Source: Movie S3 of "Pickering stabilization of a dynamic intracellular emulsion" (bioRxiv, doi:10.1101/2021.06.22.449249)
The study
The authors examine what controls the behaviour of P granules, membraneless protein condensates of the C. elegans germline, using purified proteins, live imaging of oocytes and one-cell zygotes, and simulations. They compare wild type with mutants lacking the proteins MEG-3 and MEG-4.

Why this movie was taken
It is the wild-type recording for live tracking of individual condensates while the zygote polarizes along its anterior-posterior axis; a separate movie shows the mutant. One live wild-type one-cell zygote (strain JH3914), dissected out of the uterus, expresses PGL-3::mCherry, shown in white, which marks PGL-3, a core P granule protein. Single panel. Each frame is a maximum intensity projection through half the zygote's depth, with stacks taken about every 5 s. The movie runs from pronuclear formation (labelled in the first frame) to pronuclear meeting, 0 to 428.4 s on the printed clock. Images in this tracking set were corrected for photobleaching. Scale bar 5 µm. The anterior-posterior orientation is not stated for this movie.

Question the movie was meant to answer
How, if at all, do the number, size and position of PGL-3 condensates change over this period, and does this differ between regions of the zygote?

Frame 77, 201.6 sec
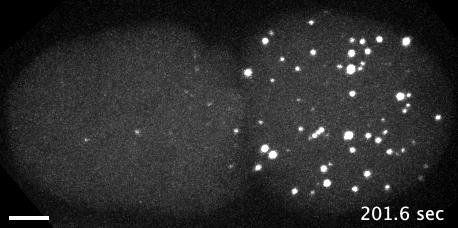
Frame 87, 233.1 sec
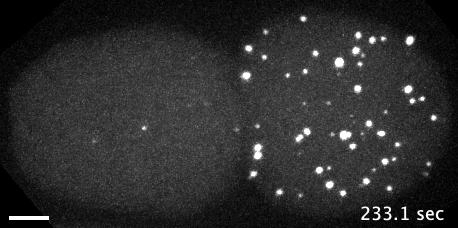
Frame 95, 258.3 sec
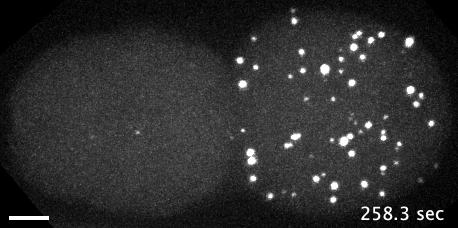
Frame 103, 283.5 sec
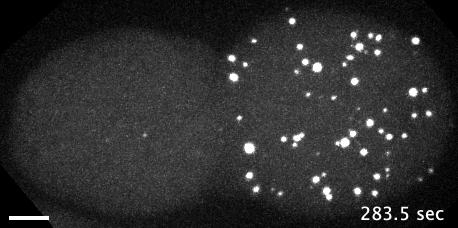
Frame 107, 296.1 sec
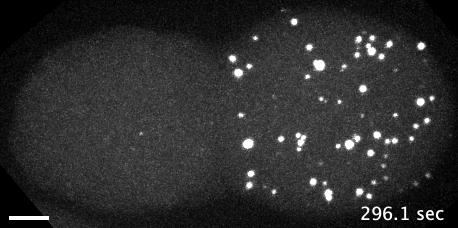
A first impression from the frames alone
A pair of large granules stays paired for about 75 s, then fuses and rounds within one or two stacks. Frames: two bright granules lie side by side from about 202 s, travel together with the furrow region, become one elongated body near 277 s, and form one round, larger body by 283 s that persists to the end. Inference: the wait before coalescence is at least ten times longer than shape relaxation, so the slow step is probably at the interface (a surface film or clusters, e.g. MEG-3) while the PGL-3 core stays liquid-like. Co-movement for this long makes chance overlap at different depths less likely, though not impossible.

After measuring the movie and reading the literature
Two P granules fuse soon after meeting
Two large P granules beside the furrow travel near each other for over a minute but are visibly separated more than once, then merge within about 19 seconds of the last clear gap, so the film shows an ordinary fusion and no long wait in contact.

What cannot be tested comes first: the movie has no depth information and no MEG-3 channel, and it holds one clear fusion in one embryo. It cannot name the cause of any delay.

The first reader saw two large granules beside the pseudocleavage furrow stay paired for about 75 s, then fuse, and inferred a surface barrier. The fusion is real. The granules share an outline at 270.9 s, form an elongated body at 277.2 s and a compact one at 283.5 s. Its area, about 96 pixels, is near the 90 expected from adding the two volumes, although the blur-corrected radius is larger than a strict sum predicts.

The long contact is not supported. The largest centre distance at which the two could touch, using blur-inflated sizes, is 8.85 pixels. By three methods the pair exceeds this in 5 of 11 stacks between 201.6 and 264.6 s, including 11 pixels (1.4 um) at 220.5 s and 9.4-9.5 at 252.0 s. A projection can only shorten a distance, so those gaps are real. Simulated touching discs with the same blur and clipping always gave a saturated bridge, whereas the movie shows a valley of 83 at 220.5 s and 136 at 252.0 s. The remaining stacks do not exclude touching, so brief earlier contacts are possible. Merger is under way at 270.9 s, so the final wait is at most about 19 s and may be under 6 s. Rounding takes roughly 6-13 s. A tenfold gap between waiting and relaxing is gone.

Staying near each other does not show binding. The pair moved together somewhat more closely than the next neighbour did, which leaves a tether possible, but only one pair was compared. Of 13 wild-type pairs that overlapped in projection, 11 later parted; depth overlap is the simplest reading. In the meg-3 meg-4 movie both pairs inspected parted, one after more than 200 s of closeness, so closeness does not need these proteins. 

The source paper sets fusion aside as infrequent in vivo, and Figs 3, 4, S6 and S7 do not show it. Wang et al. 2014 already imaged fusing zygote granules every 580 ms with PGL-3 and MEG-3 labelled, with granules staying close for several seconds and a typical pair rounding in 25 s.

This is an ordinary P granule fusion. Depth-resolved stacks of this pair from 214 to 277 s would settle whether any surface-limited wait exists.

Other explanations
1) Surface film or MEG-3 holding touching granules apart for 75 s: contradicted by gaps in 5 of 11 stacks. A wait of up to about 19 s is not excluded; about 8% that a film-limited wait operates here; untested, no MEG-3 channel.
2) Tether or shared pocket holding the pair near: the pair's relative step (rms 2.1 px per stack) is smaller than that of the next neighbour (3.0 px at 17 px), which favours this somewhat; but near neighbours in a sheared flow also move alike, and only one pair was compared. About 10%.
3) Depth overlap and no fusion: disfavoured by growth and 145 s persistence; about 4%. 
4) Brief touch-and-part contacts before the final one (214 and 233-239 s, distances 7.7-8.4 px): not excluded by distance. Of 13 wild-type pairs that overlapped in projection for at least two stacks, 11 later parted, 1 ran to film end, 1 was this pair. Depth overlap is the simplest reading, but real contacts without fusion would look the same, and label swaps in crowded areas contaminate the count.
5) Tracking or splice artefact: about 1%.

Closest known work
PMC4296509 (opened; Wang et al. 2014, eLife): in zygotes, posterior granules 'grow and fuse'; with GFP::MEG-3 and mCherry::PGL-3 at 580 ms per stack, 'granules remained close to each other for several seconds before initiating fusion' and a typical pair took 25 s to become quasi-spherical. Same: stage, marker, proximity, fusion, rounding, and the two-colour sub-second imaging the first reader proposed. Differs: longer proximity without continuous contact, and seemingly faster rounding (about 6-13 s, coarsely sampled); nothing new of substance is left. PMC8758715 (opened): commentary saying MEG-3 lowers PGL-3/RNA surface tension fourfold, using microrheology and coalescence. PMC12289542 (opened): review listing P granule fusion values from Brangwynne et al. 2009, itself not opened. PMC5262379 (opened): no fusion timing in the passages read. PMC11788481 and PMC8514506: abstracts only, general coalescence dynamics.

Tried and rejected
The automatic merger list is dominated by label swaps, so no fusion rate is given. The mutant pair count (2 parted, 11 track ends of 13) is also unreliable, because large saturated granules are detected twice; only the two pairs checked by eye are used. Four other crowded wild-type events showed no demonstrable contact delay. Two-component fits after 277 s were discarded. An earlier statement that six stacks showed certain gaps is narrowed to five after a check. Wild-type against mutant delay cannot be compared: one embryo each and no fusion seen in the mutant pairs inspected.

